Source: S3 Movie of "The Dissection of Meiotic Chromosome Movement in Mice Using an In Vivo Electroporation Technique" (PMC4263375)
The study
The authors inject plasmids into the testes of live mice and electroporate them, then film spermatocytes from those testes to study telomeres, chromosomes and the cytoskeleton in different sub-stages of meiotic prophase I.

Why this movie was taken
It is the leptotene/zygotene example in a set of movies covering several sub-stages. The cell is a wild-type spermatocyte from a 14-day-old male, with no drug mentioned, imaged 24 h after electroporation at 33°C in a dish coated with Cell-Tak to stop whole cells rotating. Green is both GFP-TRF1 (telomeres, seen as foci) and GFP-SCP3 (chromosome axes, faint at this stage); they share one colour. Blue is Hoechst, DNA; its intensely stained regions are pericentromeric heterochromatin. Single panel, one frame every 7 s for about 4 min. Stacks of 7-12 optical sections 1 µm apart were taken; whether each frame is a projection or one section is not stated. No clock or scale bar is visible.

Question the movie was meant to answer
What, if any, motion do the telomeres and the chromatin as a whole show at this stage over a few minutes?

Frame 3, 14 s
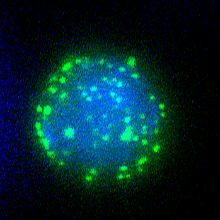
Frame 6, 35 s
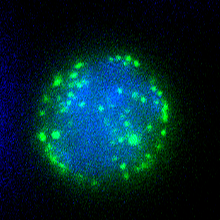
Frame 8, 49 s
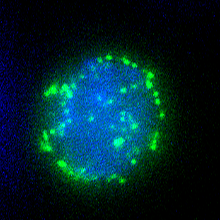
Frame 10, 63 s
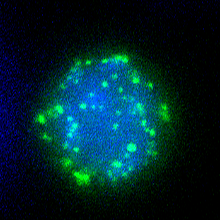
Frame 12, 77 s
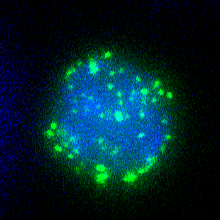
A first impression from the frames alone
A large telomere focus may dwell in one place for about a minute while the nucleus turns under it, then join the turn. Seen: from 14 to 70 s the brightest face focus keeps hovering in the same small region below and right of centre, while the rim and the heterochromatin row turn by roughly 90° (by eye). From about 77 s, what looks like the same focus is carried counterclockwise over the top and reaches the left face by 154 s. The notes describe short reversals, but joined together they look like a hold followed by a release. Inference: the focus may be held by a cytoskeletal tether or by opposing motors. Alternatively, it sits near the pole of a tilted rotation axis on the far face, until the axis moves. Identity across 7 s gaps is probable, not certain.

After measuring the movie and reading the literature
A bright telomere spot lags, then catches up
In one mouse sperm-precursor cell whose nucleus is spinning, one bright chromosome-end spot zigzags around the same place for about a minute without being carried along, then sweeps round faster than the nucleus and regains its old place; ordinary telomere wandering on top of nuclear rotation, already described, is enough to explain it.

Telomeres in early meiotic prophase are attached to the nuclear envelope and moved along it, while the nucleus as a whole turns. The question was whether one large telomere focus stays put for a minute while this nucleus turns beneath it. What follows is one focus in one cell, in projection, without depth and without labelled microtubules.

In the projected image it does. From 14 to 70 s the DNA pattern turns 86° counterclockwise and the rim about 95°, yet the focus ends 1.5 pixels from where it began, in a nucleus of about 61 pixels radius. It is the brightest face focus in 23 of 23 frames tracked, and an automatic pick agrees in 22. Large jumps near 77 and 140 s leave identity probable rather than certain. The other foci, taken together, keep their pattern better in coordinates that turn with the nucleus than in laboratory coordinates, but the correlations are low, so other dwelling foci are not excluded. A neighbouring pair used as a control wandered almost as far as the focus and did not separate the cases.

Two parts of the first reading need changing. First, the focus is not held still. Its angle zigzags by up to 25° per frame, it moves with the nucleus in frames 4-7, and its mean step, 11.1°, is close to the 12.8° seen later. Its projected speed, about 0.12 µm/s on an inferred scale, equals the paper's telomere mean. Second, it does not simply join the turn. From 70 to 154 s it covers 233° while the nucleus covers 159°. Seen from the nucleus it swings back by up to 37° of arc, then returns to within 3-11° of its earlier place.

A tilted rotation axis is a weak alternative: it should have displaced the face chromocentre far more than observed, though missing depth leaves a small contribution possible.

No anchor is needed. A random walk with the observed residual steps plus the observed rotation gives so tight a dwell in 3-10% of runs, and this focus was chosen for being striking; the test is partly circular. A loose transient tether remains possible but unlabelled; the paper finds the centrosome stable in rotating pachytene nuclei.

The paper states that random telomere motion is superimposed on rotation, and Fig 3E plots a path with bunched points. A review says a later mouse study separated residual telomere motion from rotation. The lag and catch-up of one focus is undescribed in the passages read, but it is an instance of that known behaviour. Three other movies gave no example and no fair test.

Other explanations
1. Held by a cytoplasmic landmark (microtubule cable, centrosome, opposed motors), then released. For: fixed lab-frame site; the paper finds the MTOC stable while a pachytene nucleus rotates, and clustered telomeres slow in bouquet. Against: the focus zigzags at full speed in the site and moves with the nucleus in frames 4-7. Not testable here: no tubulin or centrosome. ~12%.
2. Pole of a tilted rigid rotation. For: the focus lies ~30 px off centre, so ~30° of tilt could hold it. Against: the rotation needed from frame 4 to 10 would move the face chromocentre from (20,-26) to (-5,-11) or (49,-25); the tracked one went from (22,-21) to (17,-13), at most 11.7 px, though its search was limited to 12 px per frame. The independent face-Hoechst shift was at most ~7 px in frames 4-11, with r falling from 0.81 to 0.63-0.65. z is unknown and the full sphere fit was too weak. ~7% as sole cause.
3. Several foci passing through the site. For: 7 s gaps; companion spots change. Against: brightest in 23 of 23 frames, 22 of 23 by automatic pick. ~6%; a swap at frames 11-13 would undo the catch-up, not the dwell.
4. Drift or frame artefact: would move rim and chromatin too; excluded.

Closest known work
Nearest: PMC4263375 (source, opened): same movie; reports random telomere motion superimposed on nuclear rotation and plots speeds and single trajectories with bunched points. Differs: no nuclear-frame analysis of one focus.
PMC6823321 (review, opened): says Lee et al. 2015 computationally separated mouse nuclear rotation from single-telomere 'residual' velocity, and that worm chromosome ends mix processive runs with near oscillation on the spot. Lee 2015 itself was not found or opened, so what it plots is unknown to me.
PMC8656277 (opened): budding yeast telomere pauses ('jiggles in place'), direct and passive motion; differs in actin drive, 5-15 s pauses, rare whole-nucleus motion.
PMC6096571 (opened): mouse pachytene XY displacement as the sum of rotation and independent movement.
PMC13522668 (review, opened): rotation mentioned; no dwell in the passages read.
Left as new: only the lag and catch-up of one focus, measured once.

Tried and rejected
Sphere-rotation fit of all spots with unknown depth sign: scores 0.41-0.57 against a 0.37-0.50 null, too weak to give axes. Face-Hoechst template match against frame 4: usable to about frame 11; at frames 13 and 16 it jumps to (32,12) and (28,8) with r about 0.5, which I treated as failures. Left focus pair and top clumps as co-rotating controls: bounded search, and the pair still moved up to 30 px, close to the focus's 38 px in the same frames, so this control did not separate them and I relied on whole-pattern correlation. Face-green angular correlation: r often 0.1-0.4, too noisy per frame. Brightest-focus chains in S4 and S8 hop between foci.

